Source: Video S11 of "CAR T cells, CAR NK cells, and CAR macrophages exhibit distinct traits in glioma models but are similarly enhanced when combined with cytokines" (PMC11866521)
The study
The authors electroporate primary mouse T cells, NK cells and macrophages with mRNA encoding an NKG2D chimeric antigen receptor (CAR), or a control receptor lacking the CD3ζ signalling domain, and compare how these cells act on glioma cells in culture and in mice.

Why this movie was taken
It is the tumor-cells-only control for the macrophage co-culture movies. Mouse GL-261 glioma cells expressing tdTomato (red) are filmed alone; no immune cells are added. In the companion movies, immune cells carry ZsGreen (green). "Co-seeded" means that in the macrophage series the tumor cells were plated at the same time as the macrophages, not beforehand, so this control was plated to match. About 10,000 tumor cells were seeded per well of a 96-well plate and imaged on a MuviCyte live-cell microscope every 10 min. Single panel; the printed clock runs from 00:20 h to 34:20 h. Scale bar 100 µm.

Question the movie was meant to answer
How do the shape, number and covered area (confluence) of freshly plated glioma cells change, if at all, over time without immune cells?

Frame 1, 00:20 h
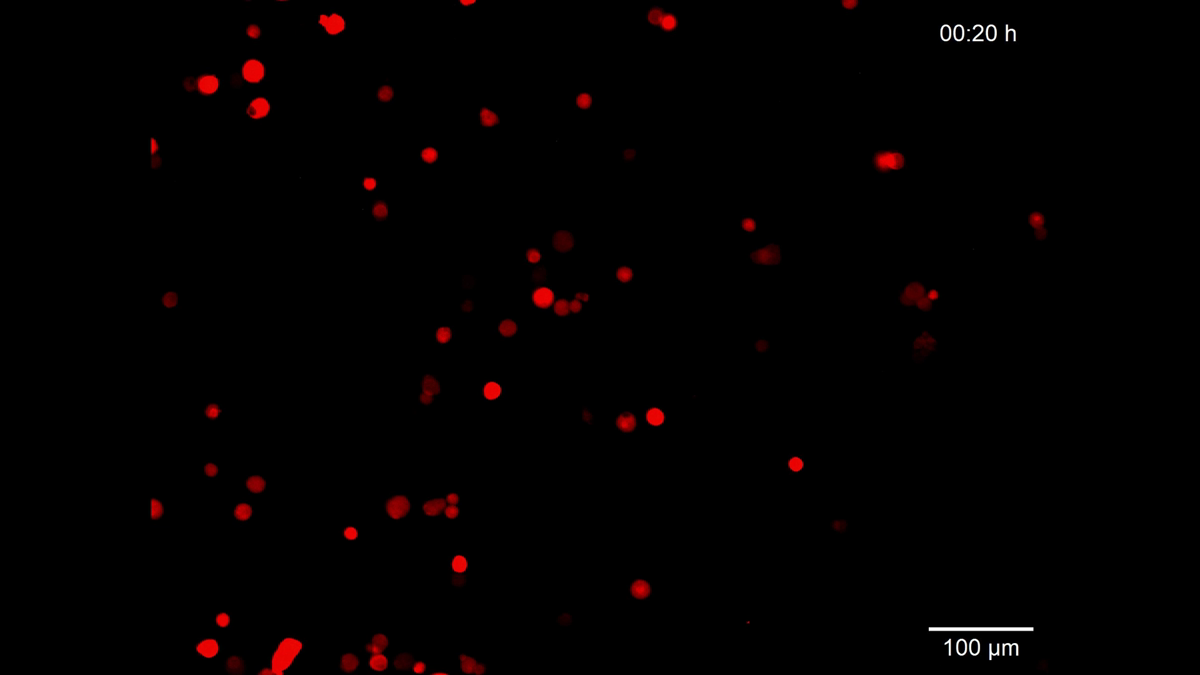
GL-261 is a mouse glioma line that grows attached to a surface. Here the cells are alone, filling their cytoplasm with tdTomato, so the signal outlines each cell body and, roughly, the area it covers. Detaching such cells for plating typically strips their adhesions, and cortical actomyosin tension pulls them into spheres. To recover, integrins must bind matrix or serum proteins on the plastic, after which actin-driven protrusions flatten the cell and allow migration and division. In the companion wells, macrophages added at the same time would meet the tumor cells during this same recovery. This control therefore shows how much change in shape, number and confluence the glioma cells produce by themselves, the baseline against which any CAR effect is judged.

At 00:20 h the population is still in the rounded, newly settled state. Nearly all cells are smooth discs about 10–20 µm across with no visible processes, mostly single, with some pairs and small clusters that may be incompletely dissociated cells or chance neighbours. They cover only a small part of the surface. One larger, elongated body may be a spreading cell or a clump. Brightness differs widely between cells, probably from unequal tdTomato expression plus differences in cell thickness and focus, so dimness alone does not indicate death. Roundness this early likewise cannot separate healthy unattached cells from dying or mitotic ones.

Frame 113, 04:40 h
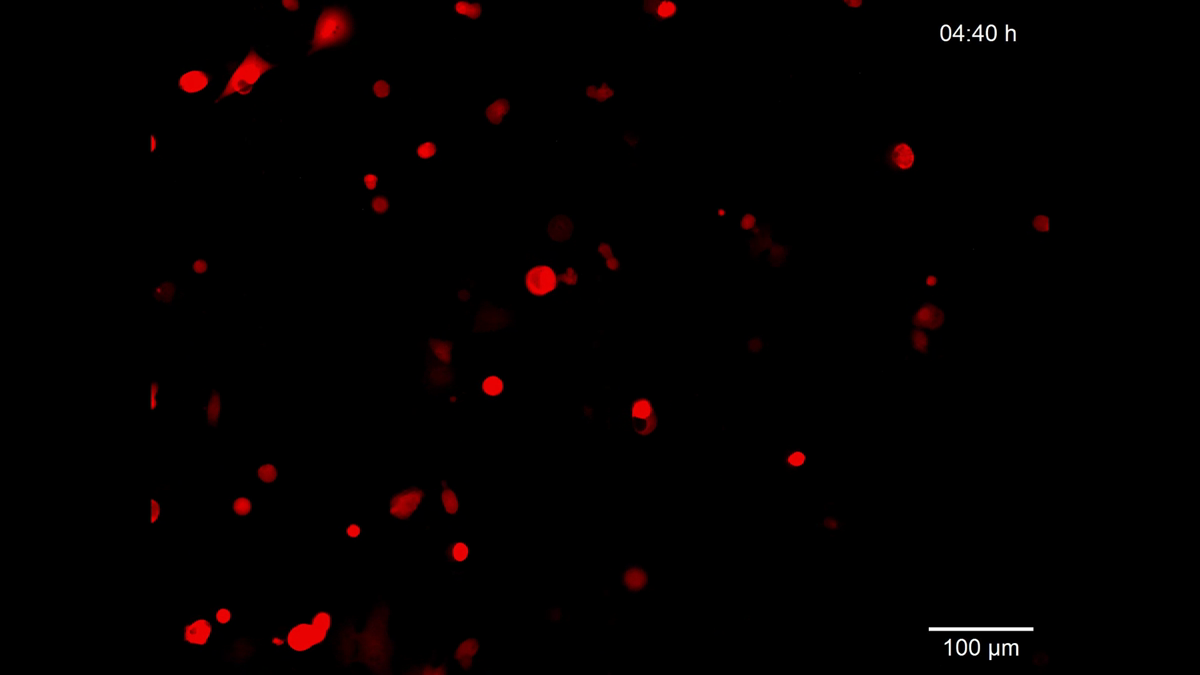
The glioma cells have begun to attach and spread, but out of step with each other: a minority flatten while most stay round. The first clear shape changes come at about 01:20–02:00 h, when a bright cell near the top edge puts out short points all round and a dim cell left of centre broadens. By 04:40 h two bright cells near the upper left edge have tapered ends, one of them where two discs came to overlap, and several dim cells have become broad and faint. One of these kept its disc shape until about 03:20 h, then widened as it dimmed, as expected when the same tdTomato is spread through a thinner layer. Underneath, integrin adhesions are probably strengthening while Rac- and Arp2/3-driven actin protrusion overcomes cortical tension.

Neighbours also come together: the bright central cell meets a dimmer one and then appears as a single larger disc, and a small doublet becomes one oval body. Overlap, tight adhesion, engulfment or fusion could each explain this, so fewer separate bodies need not mean death. One cell develops a dark, vacuole-like space, of unknown cause. I see no clear division, and confluence remains low.

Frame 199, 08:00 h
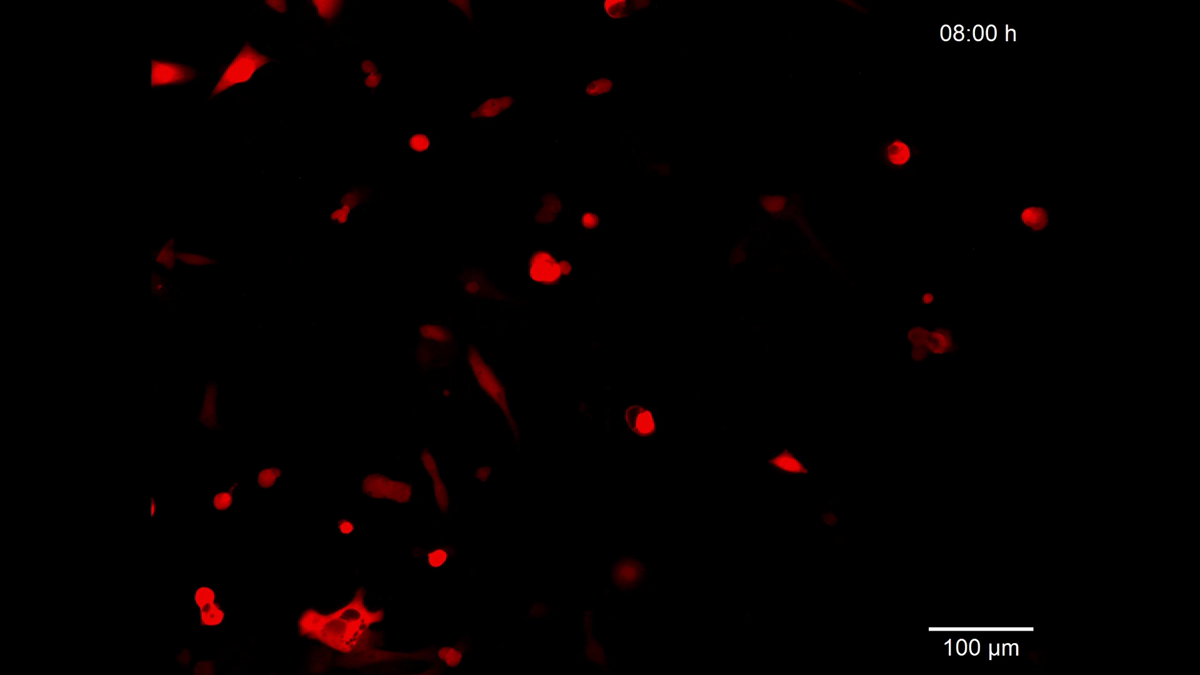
Spreading now passes into polarisation, and one glioma cell goes straight on to a likely division. Near the top left a disc elongates into a spindle about 40 µm long by 07:00 h, rounds up by 07:20 h, stays a smooth sphere for about 30 min and is two touching bodies at 08:00 h. Spread, round, then paired is the order expected when a mitotic cell loosens its adhesions and an actomyosin ring cleaves it; a large bleb remains possible until both bodies respread.

Meanwhile several cells go from round to spindle or branched forms. One bright cell holds its disc shape until about 05:40 h, puts out short points by 06:20 h, and by 08:00 h is a dimmer spindle about 110 µm long. Once flattened, it probably concentrates Rac-driven protrusion at a few ends while myosin narrows the rest along its adhesions. Another cell trails a long thin process, and the bright cluster near the bottom edge flattens into a branched sheet with dark holes, either vacuoles or gaps between cells.

The central merged disc shows lobes again from 05:40 h, which favours adhesion or overlap over fusion, though blebbing is possible. Elsewhere a disc resolves into two bodies and later looks single again, so I do not count that as division. Overall confluence stays low.

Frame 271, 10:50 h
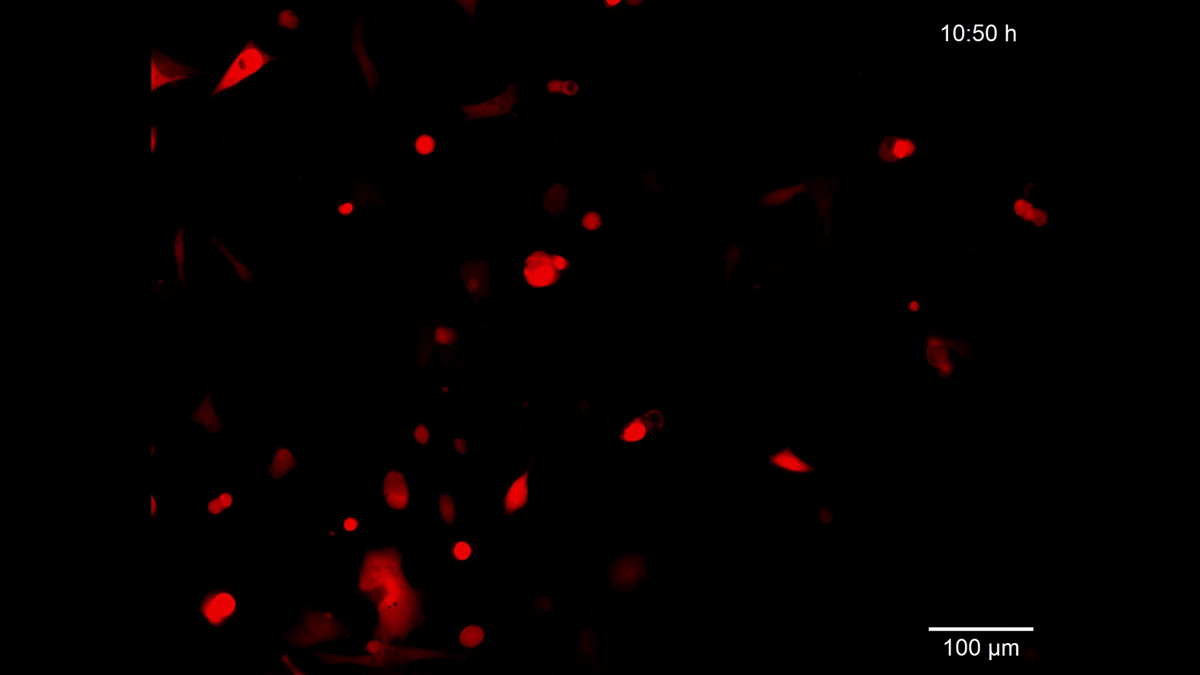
The spread glioma cells now migrate. The spindle that polarised by 08:00 h shortens from about 110 to 55 µm as its rear retracts, brightens as it thickens, and travels roughly 100 µm toward its tapered end, ending with a new thin process behind it. Leading adhesions probably held while myosin pulled in the rear, so polarity becomes net movement.

A dumbbell-shaped body nearby stretches to a thin bridge at about 09:20–09:40 h and is two similar-sized ovals by 09:50 h. It came from the small round doublet that had merged into one oval, so two bodies present from the start, perhaps sisters still joined, have pulled apart and no cell is added. The pair near the top left respreads without separating, becoming one spindle over 50 µm long by 10:00 h. Daughters still tethered by a bridge, or a furrow that regressed, would both look like this. In human fibroblasts, division without firm adhesion stalls before abscission, and traction can later rupture the bridge (PMC5823655). Many cells remain round.

The bottom cluster broadens and dims, then elongates, leaving a dim spread cell beside it. The long process I assigned to one right-hand cell probably belongs to a separate dim cell, since the two have moved apart. Two round cells at lower left merge in outline, so body counts remain unreliable; confluence is still low.

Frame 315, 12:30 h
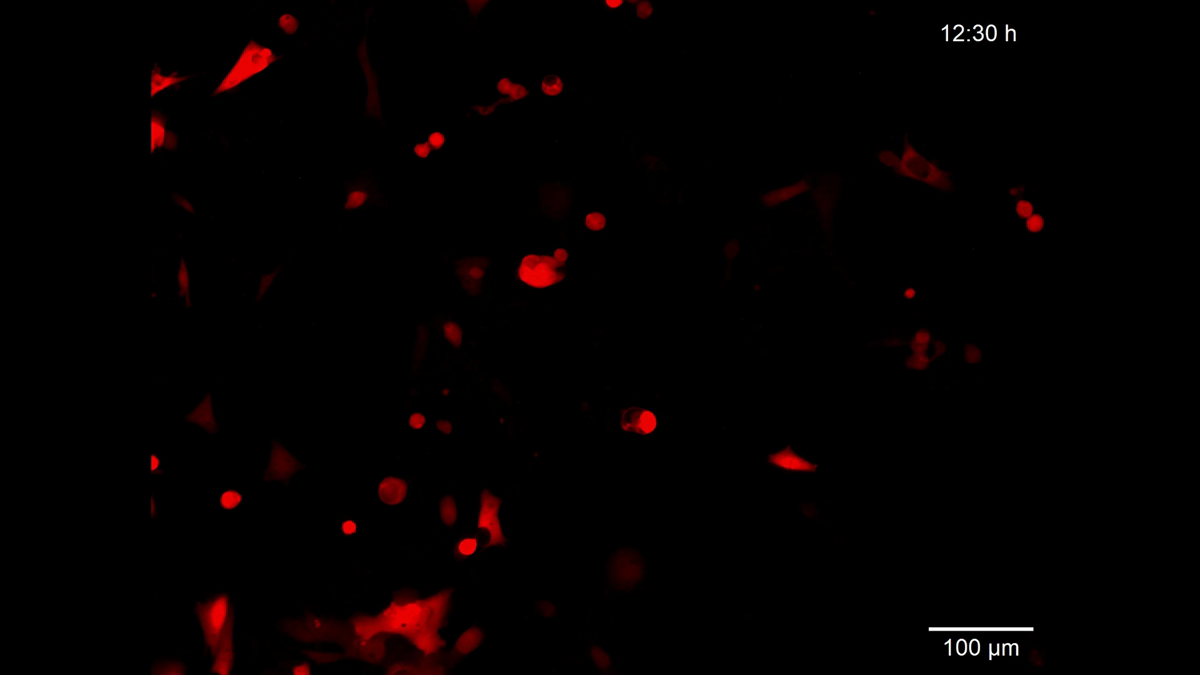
A second glioma cell now splits in two while others still attach. The bright round cell in the upper left-centre, long a single disc about 19 µm wide, is two bodies at 11:30 h, drawn apart on a thin strand at 11:40 h, and afterwards a touching, equally bright pair, each about 13–14 µm wide. An actomyosin ring cleaving a mitotic cell fits this. The cell had never spread, so no rounding announced mitosis, and neither half has respread, so division is likely but unproven. Nearby, a branched spread cell contracts into a round body by 11:50–12:00 h and is two-lobed by 12:30 h, still trailing a thin process. Mitotic rounding fits, though detachment with blebbing is possible.

Late spreading continues: the bright disc at upper right flattens into a dim, pointed cell with a dark central space, and one at lower left elongates. The migrating spindle reaches a round neighbour, becomes multi-pointed and turns, with a dark notch between them; contact probably redirected its protrusions. The central cluster's distinct lobes further favour adhesion over fusion. Confluence remains low.

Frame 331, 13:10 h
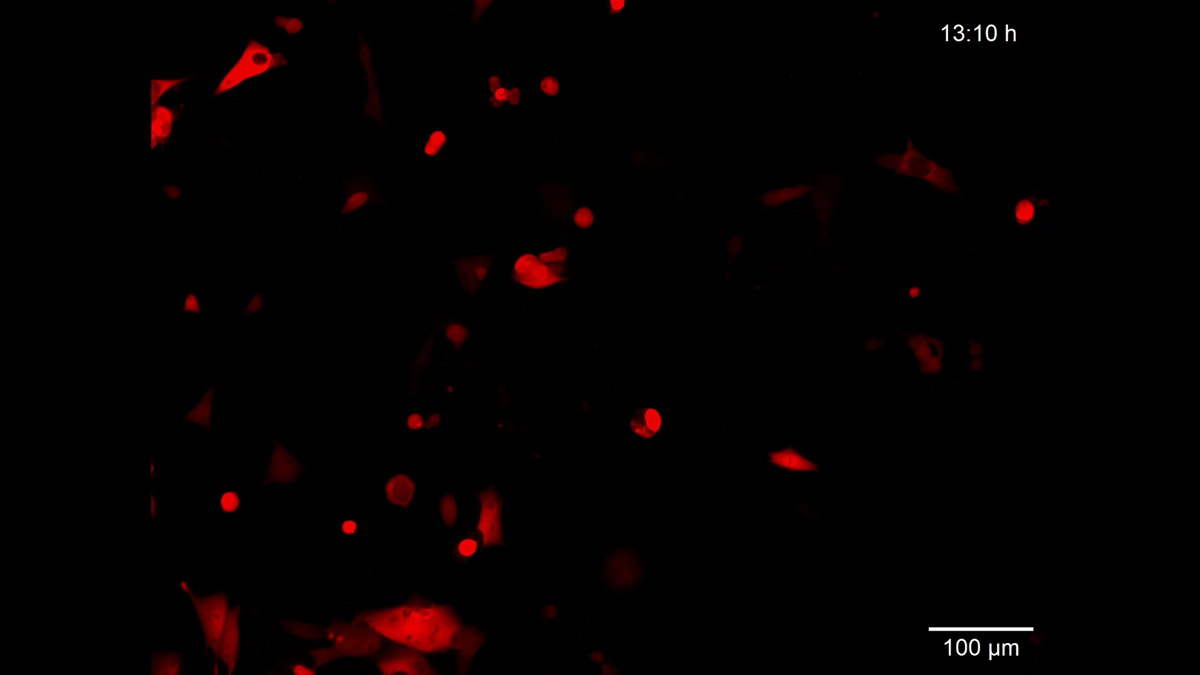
One glioma cell now goes through violent blebbing or break-up, although no immune cell is present. The rounded, two-lobed cell near the top, still trailing a process at 12:30 h, becomes a beaded, winding string by 12:40–13:00 h, then gathers into several small round bodies around one bright core. A dividing cell should give two similar daughters, so this weakens my mitotic reading. Apoptotic blebbing and vigorous non-lethal blebbing both fit; in each, myosin contraction probably tears the cortex from the membrane, and without a death marker they cannot be told apart.

The two bodies in the upper left-centre press together but keep a waist, as daughters still joined by a bridge would, or a furrow starting to regress. At the right edge, by contrast, two round cells become one larger bright body by 13:00 h, probably overlapping or adhering tightly.

Spread cells keep remodelling: the left-edge spindle retracts into a short wedge by 12:50 h, while the large bottom cell smooths into a broad oval with small dark, vacuole-like spaces. Confluence stays low, near 5% of the field.

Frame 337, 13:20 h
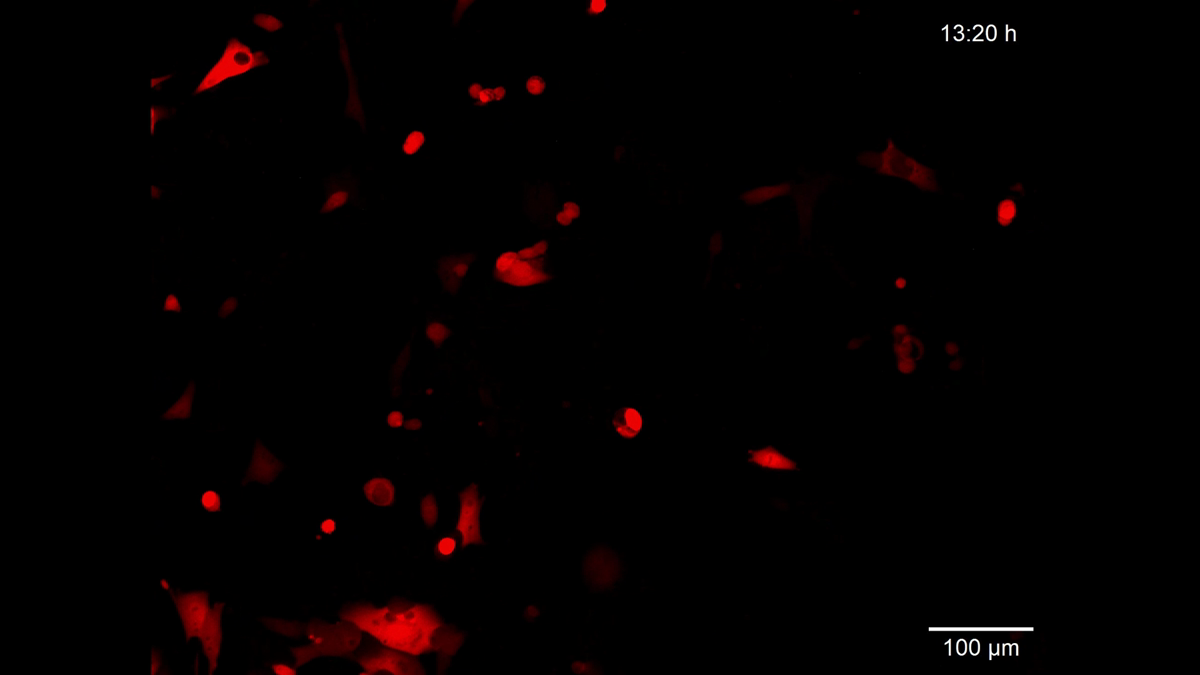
Weak adhesion lets round glioma cells roll and bleb, which can mimic division. The round cell just above the central cluster, a single disc at 13:10 h, is now two touching lobes of similar size and brightness. A cleaved mitotic cell would look like this, but the same cell showed two lobes several times between about 08:20 and 10:20 h and returned to a single disc. Two adhered cells turning until one hides the other, or repeated blebbing, explains it better, so I count no division.

The dim, vacuolated group at right rearranges into round lobes beside a thin ring. Several bodies have clustered there since the start, with separate lobes by 09:00 h and a ring by 12:00 h, so this is probably a small clump shifting around one swollen, vacuole-bearing cell, not fresh apoptosis. The blebbing cell near the top stays as several small round bodies, again unlike two daughters. The pair in the upper left-centre loses most of its waist, either pressing together or regressing its furrow.

All cells shift together by about 20 µm, which is field movement and not migration. Confluence stays low.

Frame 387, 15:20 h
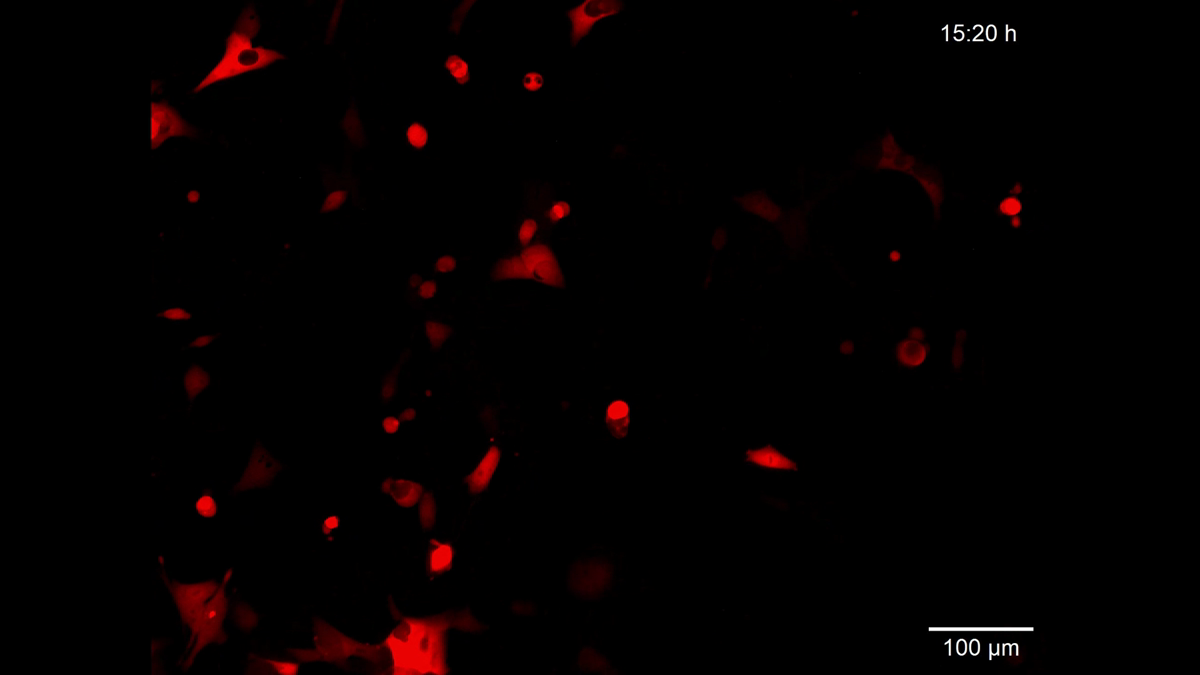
The spread glioma cell in the lower centre shows migration limited by its rear adhesion. It narrows away from its round neighbour, is strung out by 14:20 h, and by 14:30 h has a compact body linked by a thin tether to material beside that neighbour. By 15:00 h the tether is barely visible. Myosin probably pulled the body forward while the tail stayed anchored. The round neighbour is then larger and angular, perhaps because tail material was left on it or because it has begun to spread.

Near the top left, the long spindle formed by the pair that appeared at 08:00 h comes apart: a waist thins from about 13:40 h, a thread remains at 14:10 h, and two bodies are separate by 14:20 h. Sister cells that stayed bridged and pulled until the bridge broke would do this, so that division is now probable, with separation some 6 h after cleavage. The upper left-centre pair has looked like one disc since 13:40 h, either tightly pressed daughters or a regressed furrow. The blebbing cell near the top regathers into one lobed body.

A dim cell left of the central cluster, with a small round body on it, rounds by 14:20 h and becomes several bodies by 15:00 h, either dividing or fragmenting. At the top edge a cell spreads as the bottom sheet contracts, so confluence stays low.

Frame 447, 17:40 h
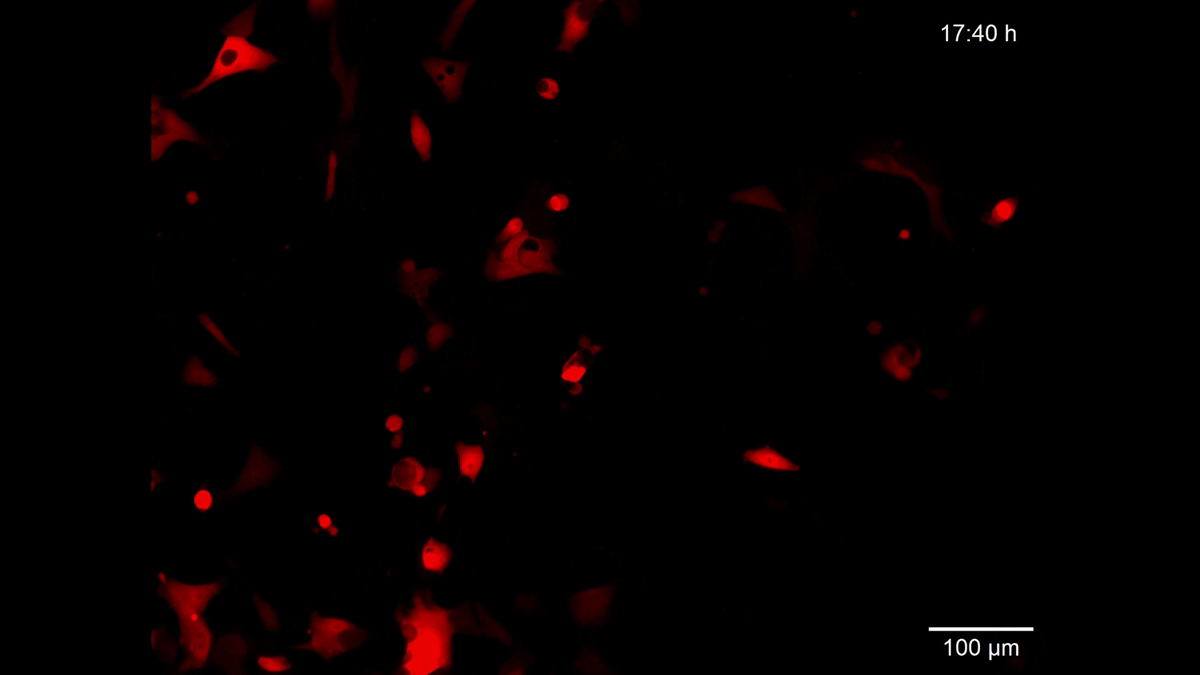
The glioma cells are still recovering adhesion, and several that looked blebbed or stalled now spread, so blebbing here was often reversible. Near the top, a lobed body flattens by 16:50 h and is a triangular cell with two round, vacuole-like spaces by 17:40 h. This is the cell that looked to be breaking up, which argues against apoptosis there: a dying cell should not rebuild adhesions and protrusions. The upper left-centre disc elongates into one spindle about 50 µm long, which could be a single cell, a binucleate one or two joined daughters. Left of the central cluster, the separate dim bodies give rise to an irregular spread patch, so they were not all dying fragments.

The lower-centre migrating cell advances about 30 µm toward its neighbours, then retreats by 17:40 h; contact may have reset its polarity. The bright central cell drifts about 60 µm while lobes form and vanish, suggesting weak adhesion. A dark crescent around a rounded body in the cluster opens into a hole, either a vacuole, a gap or perhaps cell-in-cell engulfment.

I see no new convincing division; confluence remains low, near 6% of the field.

